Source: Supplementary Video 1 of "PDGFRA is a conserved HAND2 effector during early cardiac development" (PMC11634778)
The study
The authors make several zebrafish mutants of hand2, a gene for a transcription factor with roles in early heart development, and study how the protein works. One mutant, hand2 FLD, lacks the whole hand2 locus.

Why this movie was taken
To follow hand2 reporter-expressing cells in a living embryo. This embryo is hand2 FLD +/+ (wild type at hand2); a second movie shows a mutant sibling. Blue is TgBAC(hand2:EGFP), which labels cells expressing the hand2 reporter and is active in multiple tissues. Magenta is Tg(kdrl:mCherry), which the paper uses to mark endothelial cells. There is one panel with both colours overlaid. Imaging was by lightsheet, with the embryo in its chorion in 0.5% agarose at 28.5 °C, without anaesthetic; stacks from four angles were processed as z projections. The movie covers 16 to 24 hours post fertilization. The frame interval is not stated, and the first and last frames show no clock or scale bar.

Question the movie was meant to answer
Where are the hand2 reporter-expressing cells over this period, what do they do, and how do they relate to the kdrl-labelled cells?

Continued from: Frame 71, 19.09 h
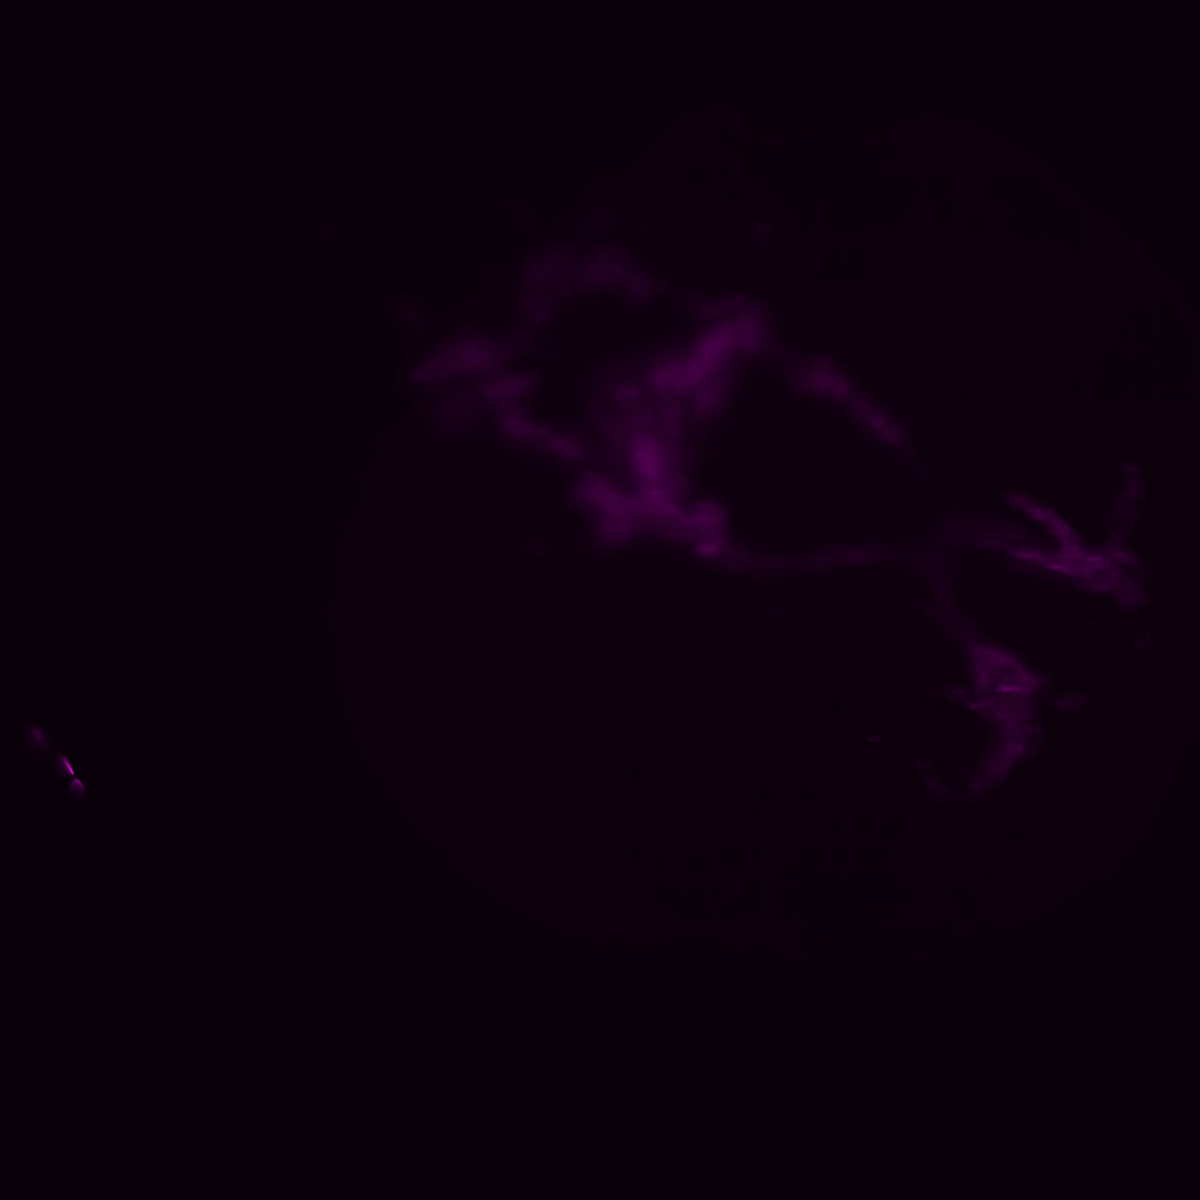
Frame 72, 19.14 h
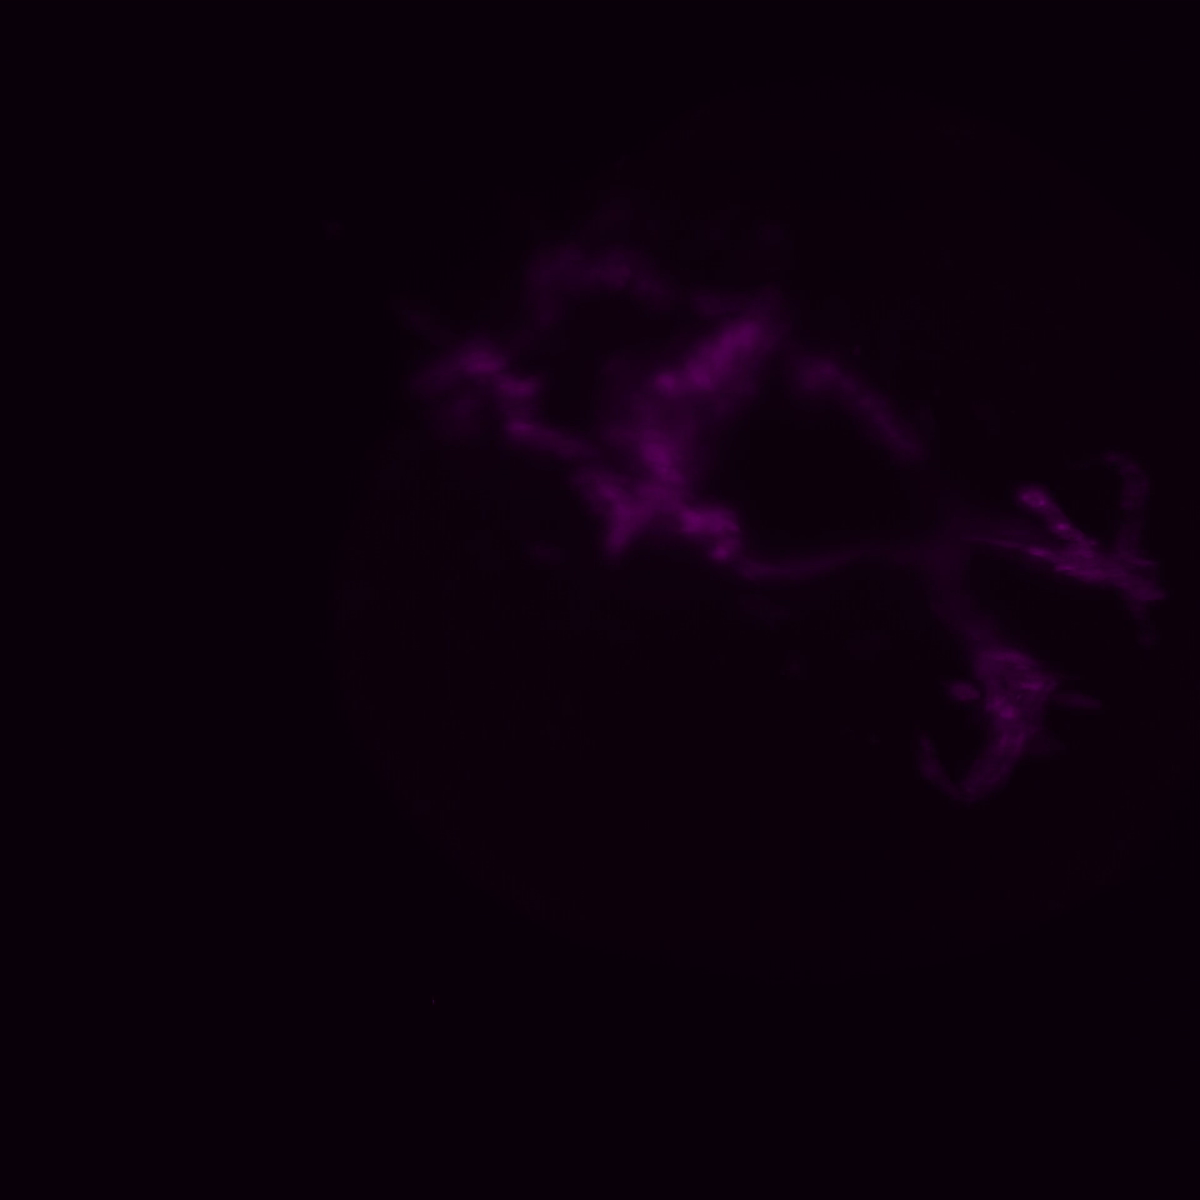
The endothelial network keeps its layout over this short interval and remodels mainly at its edges, as expected of cells changing shape within a plexus already laid down. The fainter cord between the transverse band and the junction becomes slightly longer and smoother toward the junction, probably as neighbouring angioblasts align, though maturing mCherry could add to this.

Along the two head-ward limbs, one slender projection now ends in a rounder, brighter tip, and another beside the opposite limb has become a compact ovoid body. A migrating cell body or retracting process could explain either shape; rounding before division is also possible, but no daughters are visible.

The band resolves into more distinct cell-sized lobes without changing position. Partly that may be better focus, so it does not strengthen an endocardial identity. Without displayed EGFP, contact with hand2 cells still cannot be judged.

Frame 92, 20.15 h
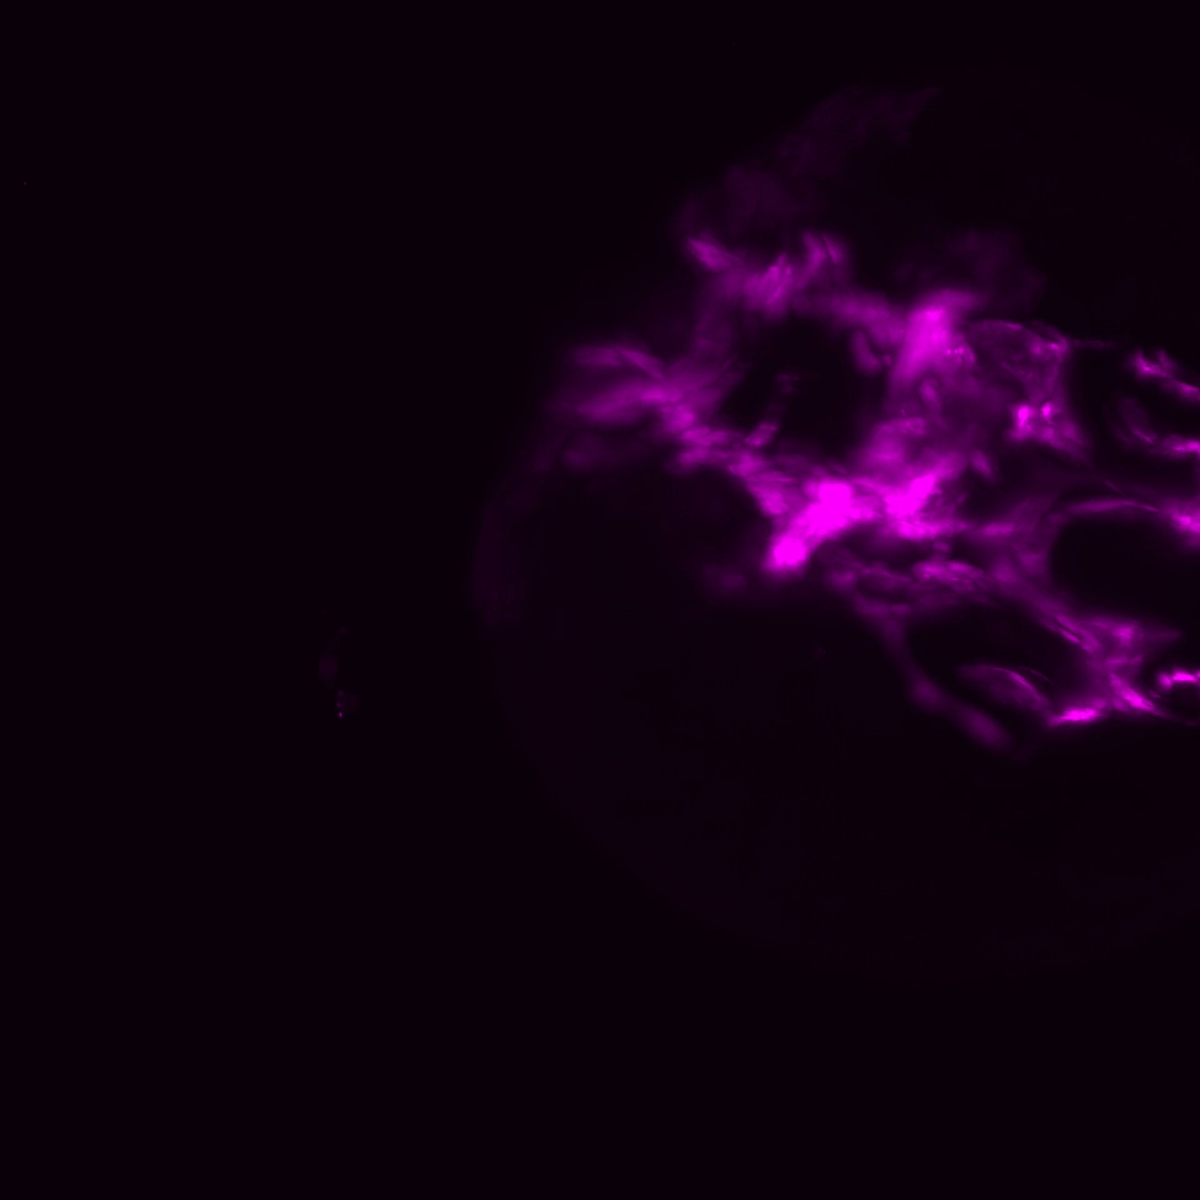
Endothelial cells thicken the sparse cord network into a branching plexus, mainly by adding cells beside the existing cords. Faint, separate kdrl:mCherry-positive cells appear along the outer flanks, first clearly at about 18.9 hpf on the rescaled clock. They elongate, brighten and link up, so by about 20.7 hpf an outer strand joins the transverse band to one head-ward limb around a cell-poor gap. In zebrafish the primordial midbrain channel appears after the first cranial arteries, beside the neural tube between eye and ear, and links to their branches (PMC5405983). The flank cells could be such venous angioblasts and the gaps could hold the optic vesicles, but some cells may have been present earlier with too little mCherry to see.

The gap between the two cords narrows as the band and the junction come closer, although embryo rotation probably contributes. Thin, curved outlines on the opposite flank suggest cells flattening around spaces; whether these are lumens is unclear.

The band becomes brightest toward its two ends, especially one, rather than gathering into a single midline cluster. Endocardium could be included, but nothing here identifies it, and without displayed EGFP its contact with hand2 cells remains untested.

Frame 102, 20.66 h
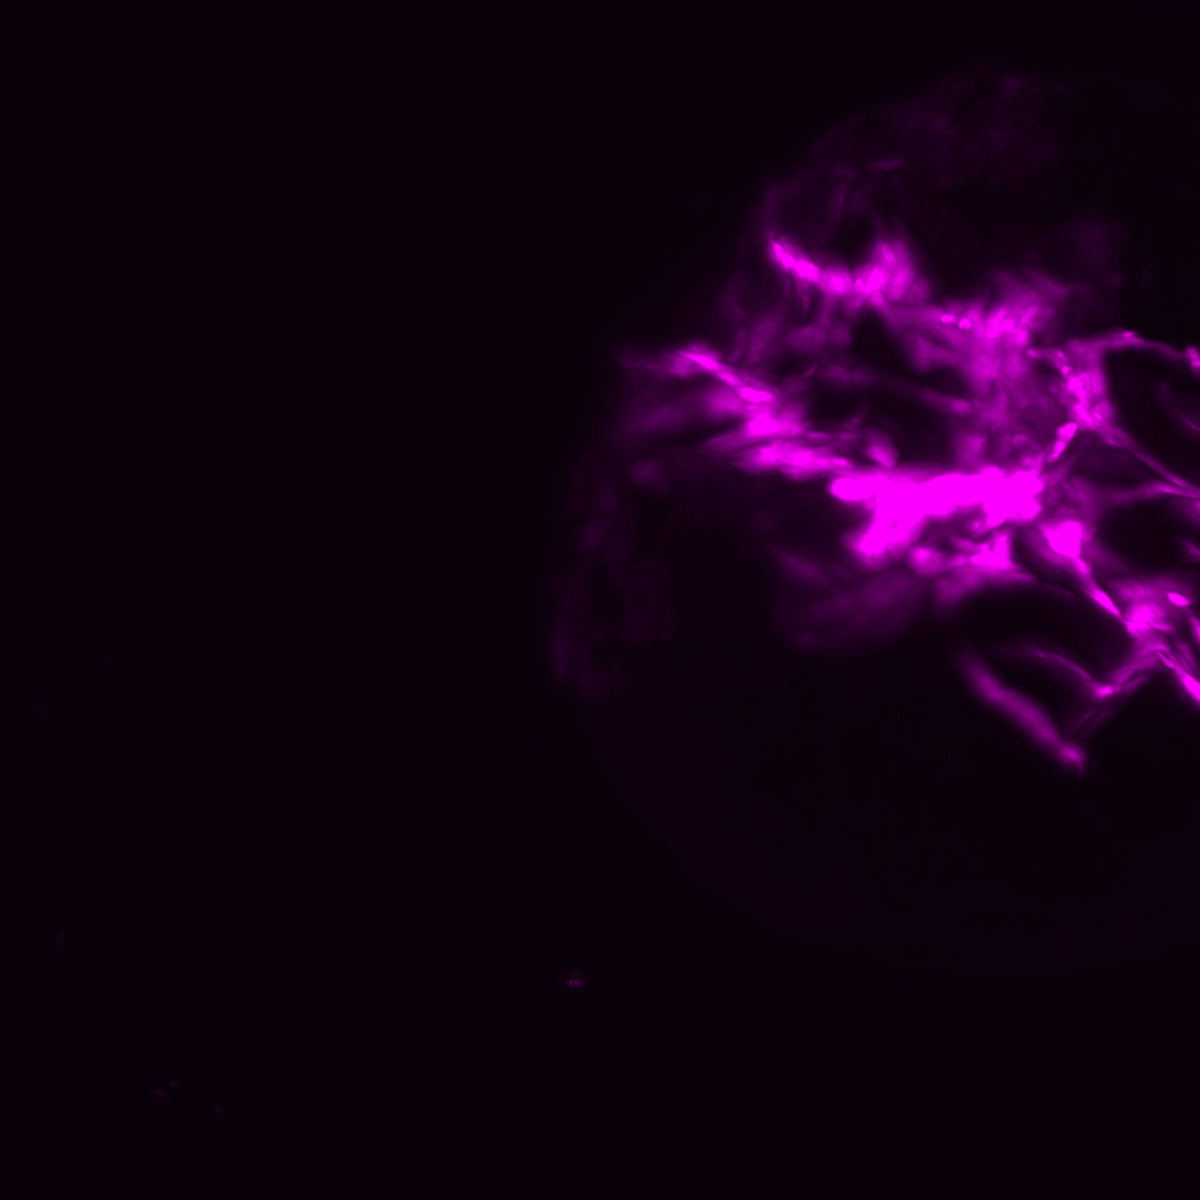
Endothelial cells concentrate into one dominant cluster at the brighter end of the transverse band, while the surrounding plexus becomes more finely subdivided. Two neighbouring kdrl:mCherry-rich lobes are still distinct at about 21.7 hpf on the rescaled clock. Within the next half hour cells bridge them, and the resulting bar then mainly thickens. Local convergence with tighter adhesion would explain this, although rotation could stack the lobes in projection and saturation hides their boundaries. The cluster lies between the cranial plexus and the trunk-ward cords, where the heart is expected, so gathering endocardium is plausible, but a nearby vessel primordium could look the same.

The cell-poor gap trunk-ward of the bar narrows, and a thin strand crosses it from about 22 hpf, probably from aligning or bridging cells. Toward the head, diffuse tissue resolves into slender cords, including one running from the cluster toward the neighbouring branch. Vessel-wall thinning and better orientation could both contribute. A faint patch appears beside the cluster on the yolk side; its identity is unclear. EGFP is not displayed, so contact with hand2 cells is still untested.

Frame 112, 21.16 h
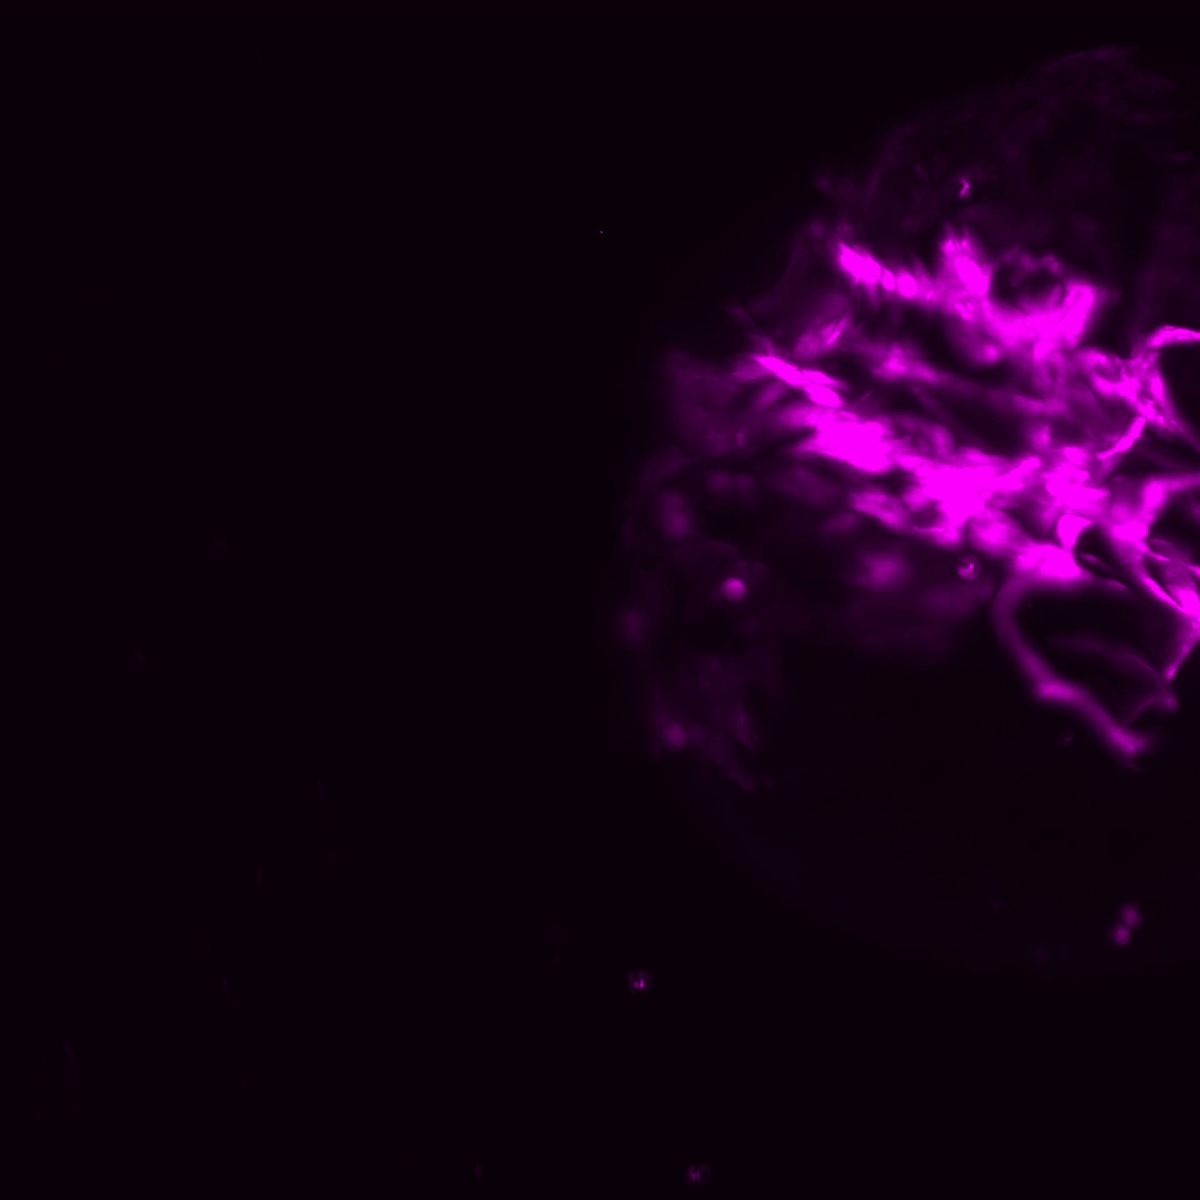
Endothelial cells bordering the compact cluster brighten until it merges into a longer chain with the neighbouring strands, while separate kdrl:mCherry-positive cells appear over the yolk. The bar loses its solid outline from about 23.2 hpf on the rescaled clock, and small gaps appear on its head-ward side. Cells may rearrange along shared junctions, but the chain is saturated and the embryo turns, so dispersal of the cluster is not established and gathering endocardium remains possible.

The strand along the yolk side of the head, previously free at its heart-ward end, gains a curved link to the plexus by about 23.6 hpf, outlining a cell-poor space. This fits sprouting and anastomosis, perhaps of a cranial vein or a vessel bordering the eye. On the opposite flank, a hook becomes a partial ring, either a vascular loop or an early lumen.

Rounded cells over the yolk are clear from about 23.6 hpf, and one moves outward against the embryo's drift over four frames. They could be primitive macrophages; in zebrafish, the rostral end of the anterior lateral mesoderm makes myeloid cells, head endothelium and endocardium, and the myeloid precursors scatter over the yolk (PMC3281886). Some spots may be debris. With EGFP not displayed, hand2 contacts remain untested.

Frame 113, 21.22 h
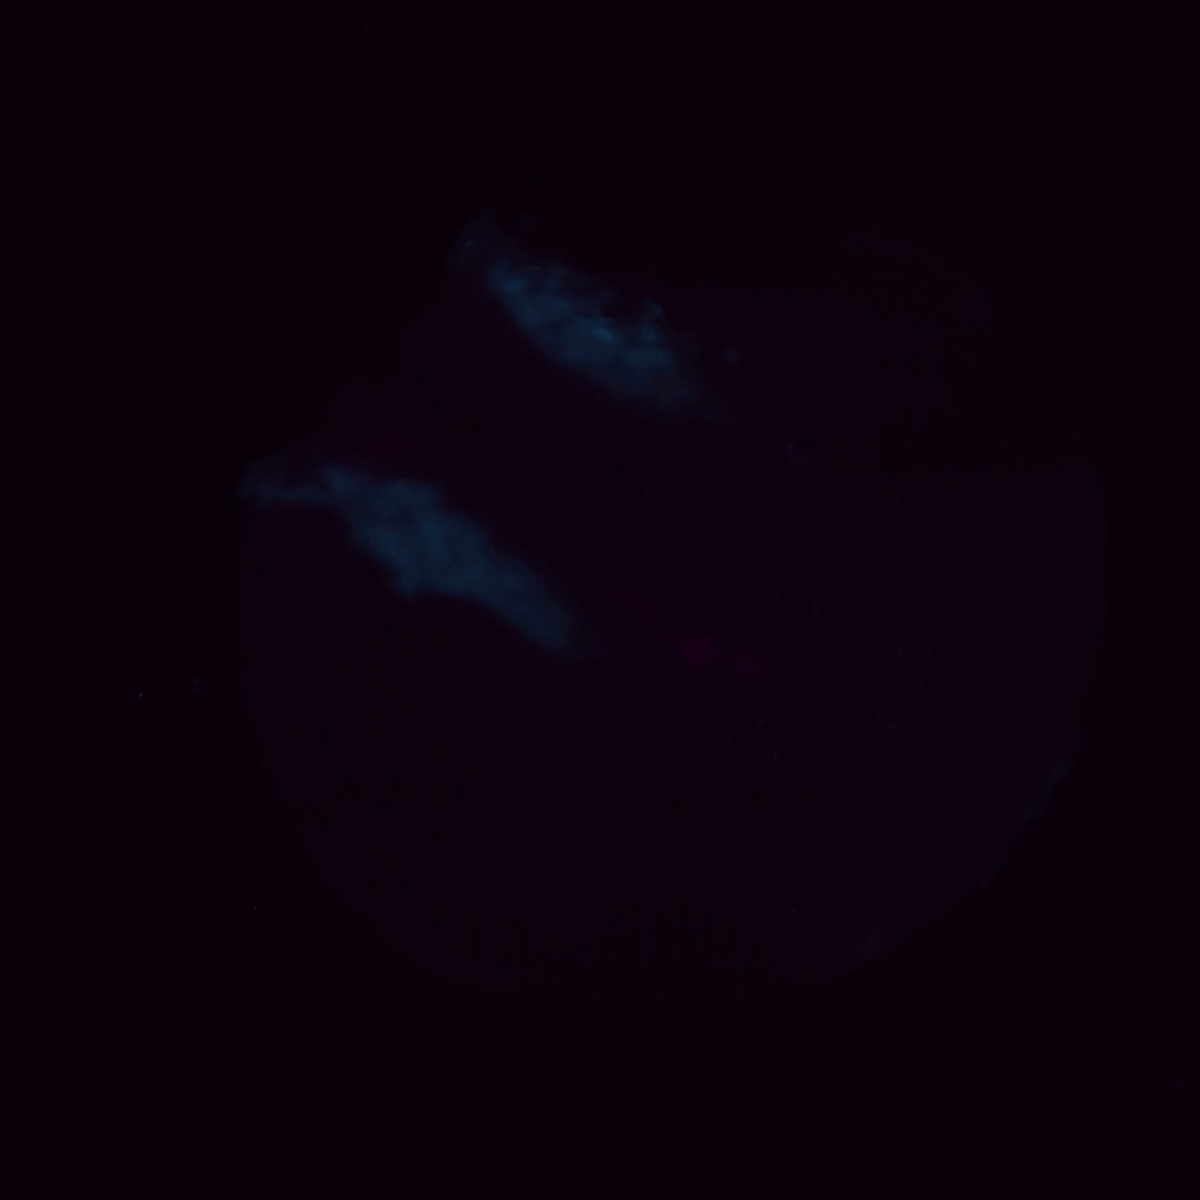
The hand2 reporter-expressing mesoderm is again two separate left and right sheets, and fused heart fields cannot part in a few minutes. The movie has restarted near 16 hpf, now with both markers overlaid, so this is the early embryo, not 21 h.

EGFP-positive cells are already arranged as elongated bilateral sheets, with a few detached cells trailing beyond one of them. The sparse kdrl:mCherry patches, the same row seen when the endothelial sequence began, lie beyond the blunt end of the other sheet, roughly in line with it. At this stage the bright parts of the two populations are neighbours, without obvious overlap. In zebrafish, hand2 is confined to the caudal part of the anterior lateral plate mesoderm, while its rostral end makes head endothelium, endocardium and myeloid cells (PMC3281886). The row therefore probably lies on the head side of the heart field, with the tapered ends of the sheets pointing toward the trunk. Weak mCherry could still hide mixed cells.

